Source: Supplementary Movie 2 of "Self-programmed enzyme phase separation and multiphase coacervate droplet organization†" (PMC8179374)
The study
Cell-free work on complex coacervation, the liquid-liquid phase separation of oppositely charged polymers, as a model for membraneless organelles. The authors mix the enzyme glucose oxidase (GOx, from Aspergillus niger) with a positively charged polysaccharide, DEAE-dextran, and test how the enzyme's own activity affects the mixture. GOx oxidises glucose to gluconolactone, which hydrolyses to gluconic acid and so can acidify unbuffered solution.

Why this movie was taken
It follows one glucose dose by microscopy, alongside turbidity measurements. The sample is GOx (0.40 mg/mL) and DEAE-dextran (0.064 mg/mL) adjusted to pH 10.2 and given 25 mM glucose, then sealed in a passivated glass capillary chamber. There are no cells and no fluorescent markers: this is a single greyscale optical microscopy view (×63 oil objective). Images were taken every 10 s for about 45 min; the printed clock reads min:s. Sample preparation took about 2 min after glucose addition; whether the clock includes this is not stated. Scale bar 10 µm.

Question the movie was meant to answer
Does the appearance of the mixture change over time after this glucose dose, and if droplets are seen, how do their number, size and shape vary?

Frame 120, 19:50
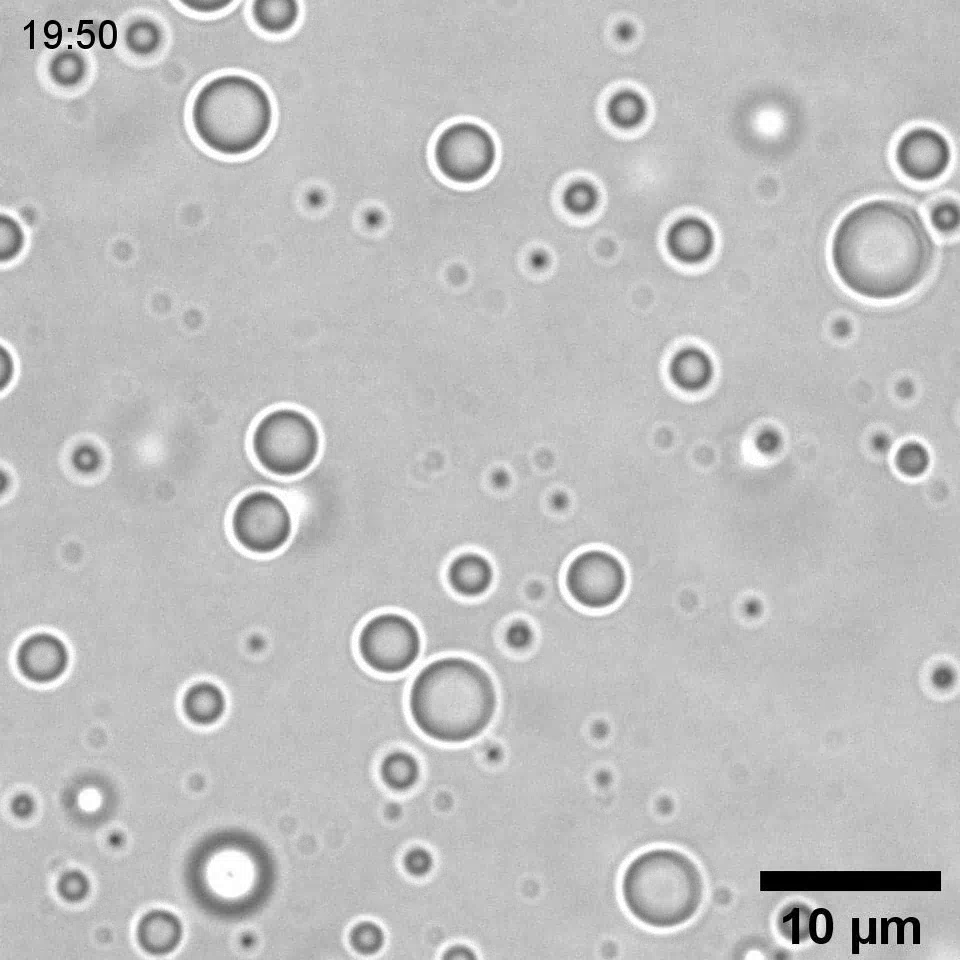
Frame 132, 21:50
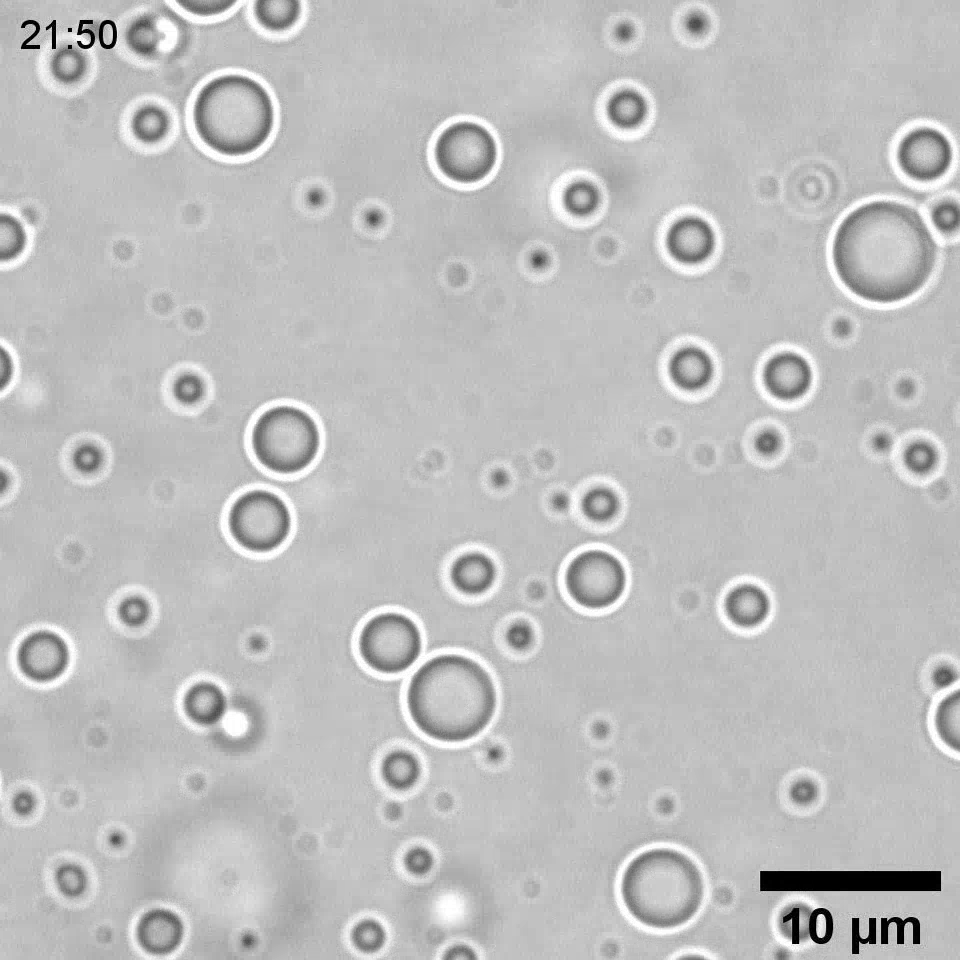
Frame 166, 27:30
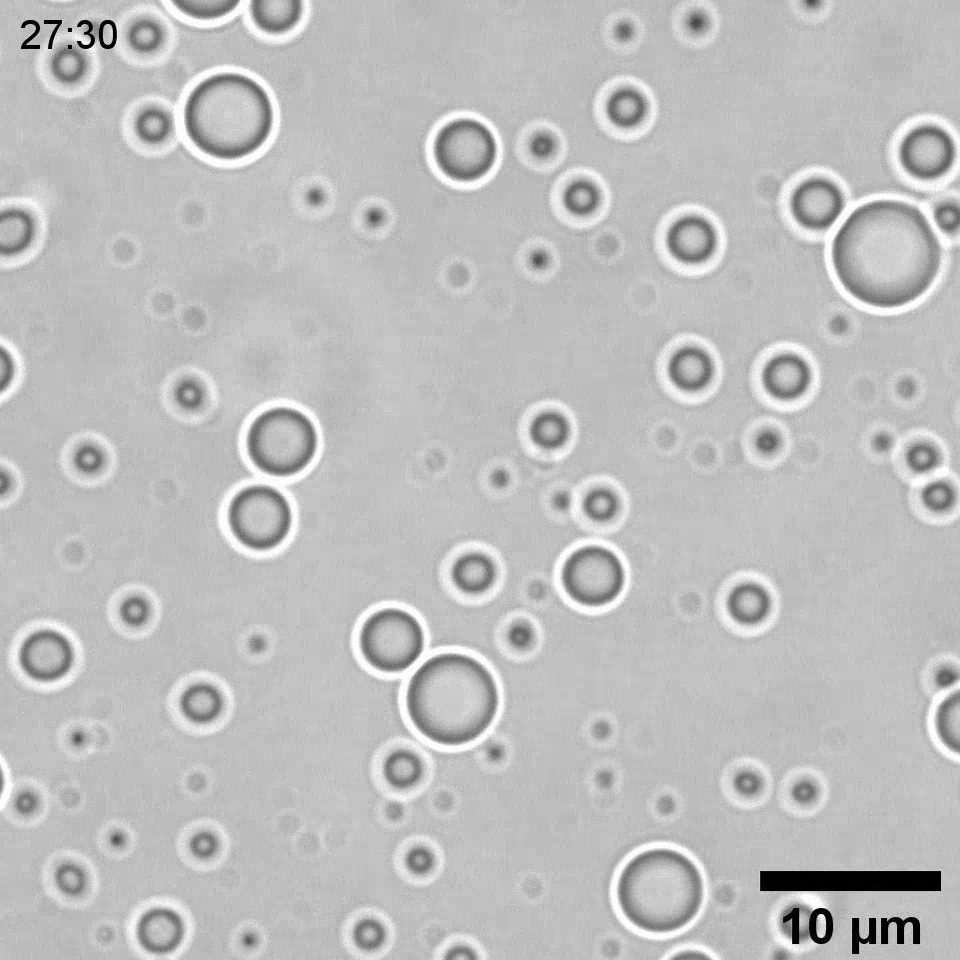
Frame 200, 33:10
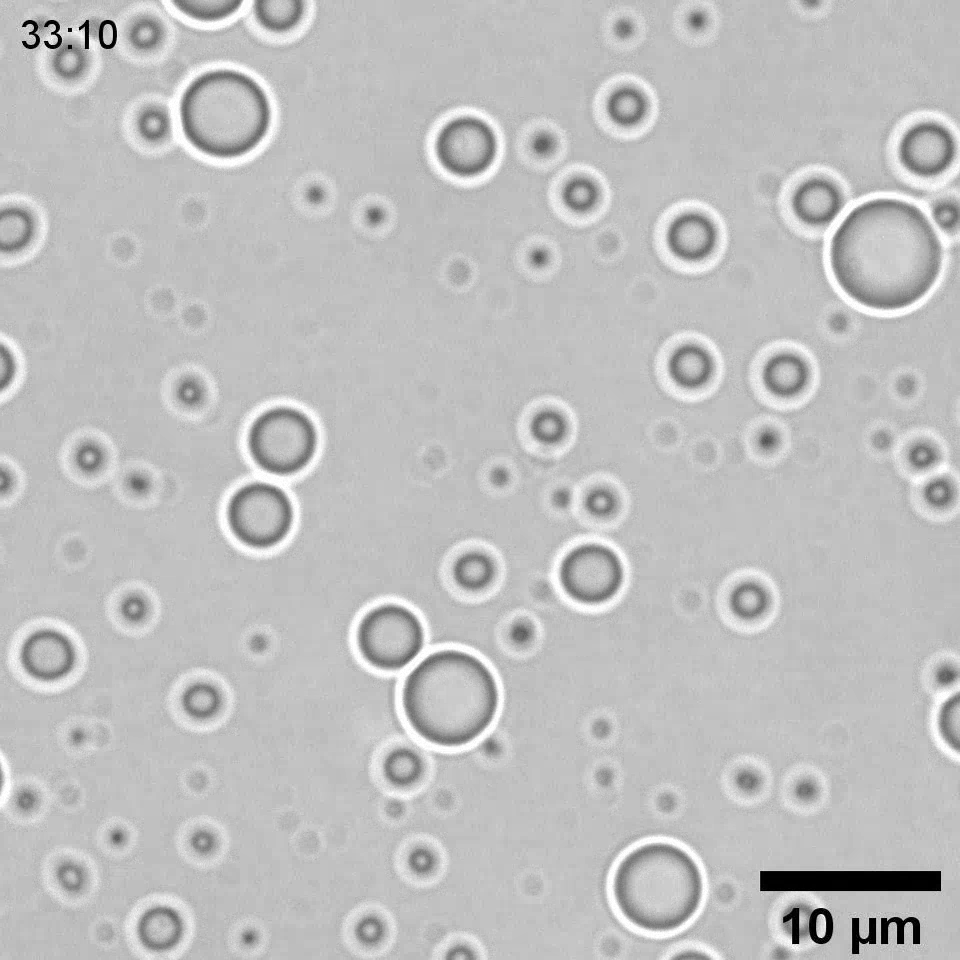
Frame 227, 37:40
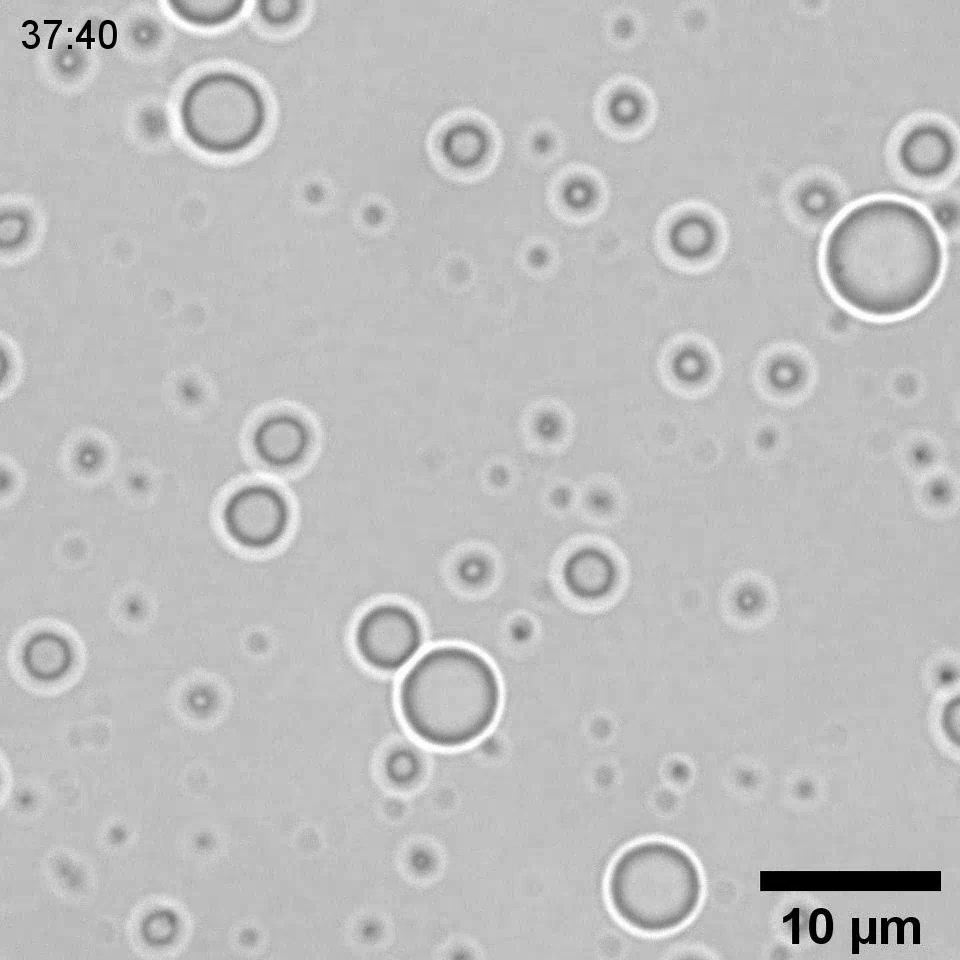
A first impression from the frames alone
Landing age may predict survival better than size: the initially larger member of a touching pair vanishes first. Seen: the upper droplet of the left pair lands by 19:30 about 3.5 µm wide and looks larger than its older neighbour (present by 12:40) at 24:20-27:30. The two look similar by 33:10-35:50. The upper is smaller by 37:40-38:20 and a ghost at 39:20, while the older one keeps a clear ring to 39:40. The same trend seems to hold elsewhere. Old droplets (far left edge, upper right, and the smaller member of the pair below centre) hold up, while later arrivals or products of late fusion (upper middle, right of centre) shrink early. The 4.9 µm upper-left droplet, landed by 14:10, also fades before older large ones. Simple Ostwald ripening should remove the smaller member first. Inference: droplets formed earlier, probably at higher pH, may have a different GOx:polymer ratio, or longer wall contact may stabilise them. Differences in droplet height hidden by the top view, or a local pH gradient, could mimic this.

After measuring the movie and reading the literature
Early-settled droplets keep their width while newcomers shrink
In one movie of protein-polymer droplets dissolved by their own enzyme's acid, all 11 early-settled droplets kept their width late on while all 17 late-settled or late-fused ones shrank inward, and the late ones usually faded slightly sooner even when they were wider.

The cause is untested: the movie has no side view, volume or label, only one field shows dissolution, and two indirect checks of the favoured mechanism failed. The pattern itself is clear.

As glucose oxidase acidifies the solution past the pH window for coacervation, every settled droplet dissolves. Simple ripening predicts that smaller ones go first. In the touching pair the reverse happens. The upper droplet, landed at frame 118, is wider at frame 148 (3.76 against 3.45 µm), equal near frames 208-215, narrower by frame 229 (3.14 against 3.57 µm), and fades four frames before its older neighbour.

Across the field, among 31 droplets at least 1.8 µm wide, 11 of 11 whose last landing or fusion came by frame 86 kept at least 94% of their width to frame 227. All 17 whose last event came at frame 109 or later fell to 91% or less; the three between were mixed. The age relation holds with width, position and neighbour distance fixed (-0.83 for shrinkage, -0.79 for fading), and width then adds nothing detectable. A later, wider droplet faded before an earlier, narrower one in 54 of 70 pairings.

The lifetime gain is small, about 24 s per 10 min of age, and fade times overlap. The relation is a step, not a slope, and including tiny droplets weakens it to -0.38 for fading.

The best reading is wall contact: older droplets have wetted the treated glass and thin without their edge retreating. One late fusion of two early-landed droplets stays elongated for at least 50 s, while three fusions around frames 99-131 are round within a frame or two, and the paper's Fig. S2 shows relaxation within seconds. In Movie 1, none of 62 fusion detections before frame 180 but four of six afterwards stay elongated, and its caption names partial wetting.

Against this, arrested fusion would also follow from stiffening material; age-dependent widening did not repeat in Movie 1; position jitter is equal; late droplets end less circular; and a flattened drop should not outlast a rounder one of equal width. Composition or ageing of early material therefore remains a serious rival, and growth in place is entangled with age.

The paper shows no droplet-by-droplet dissolution. The nearest work opened found fuel-driven droplets decaying with a rate constant independent of volume. What remains new is the split by settling or fusion time. Two-colour confocal volumes on wetting and non-wetting walls would decide between the readings.

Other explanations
(1) Different composition or internal ageing of early droplets, about 0.3. FOR: explains later fading as well as width; stiffer old material would also explain arrested fusions; early-landed but late-fused droplets (for example no. 5, 0.89) behave like late ones, as mixing predicts, though renewed wall contact predicts it too. PMC11733949 finds condensates near dissolution may swell or shrink. AGAINST: micrometre liquid droplets should exchange material over tens of minutes (inference). Untested: no label in this movie.

(2) Growth in place versus arrival at full size, about 0.1. Early droplets landed at 0.78 of their f200 width, late ones at 1.0, nearly collinear with age (rho 0.88). With growth fixed, age keeps -0.61 (p 0.001); growth with age fixed is -0.11. It may be part of the wetting mechanism.

(3) Hidden height or focus, about 0.07. New arrivals should be rounder, so equal width gives them more volume, the wrong direction. Halo offset at f200 unrelated to age (rho 0.19, p 0.28). But early droplets have somewhat higher contrast at f200 (rho -0.43, p 0.01), so height is not excluded.

(4) Local pH gradient or crowding, about 0.03. The age effect survives x, y and neighbour distance, though fade has a weak neighbour term of its own (-0.41, p 0.02); the pair with opposite fates is touching.

(5) Size-driven ripening as the main control: rejected at 1.8 µm and above; size does matter below that.

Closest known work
Nearest opened paper: PMC9400878 (passages). Every fuel-driven coacervate droplet is tracked in 3D; they decay at about the same time with a rate constant independent of volume, bigger ones lasting longer. Same: size is not the driver in the ripening sense. Left as new: splitting droplets by time of settling or fusion separates those that keep width from those that shrink.
PMC8217494 (opened, passages): complex coacervates resist Ostwald ripening; no dissolution-age test in the passages read.
PMC7560875 (opened, passages): dissolving droplets lose roundness, form vacuoles and fragment; not sorted by age.
PMC11733949 (opened, passages): condensates swell or shrink near dissolution; bulk volumes.
PMC10799045 and PMC8011908 (abstracts only): constant-radius and constant-angle loss of evaporating drops, a known kind of behaviour; contact age is not their variable.
Nine searches found no report of landing age governing coacervate dissolution.

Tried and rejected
Drift measured and corrected (about 11 px early, about 1 px after f200). Duplicated frames: none, minimum difference 1.86 grey levels. Edge measure: radial profile and circle fit agree; the first circle fit had a wrong search range, was discarded and redone. Dependence on fade threshold: none that changes the sign. Dependence on the first reader's pair: none. Jitter as a sign of anchoring: no age effect; net displacement f155-f219 is, if anything, larger in early droplets (0.13 against 0.07 µm). Age-dependent spreading in Movie 1: not reproduced. A smooth age-lifetime law: rejected in favour of a step near f90-110.

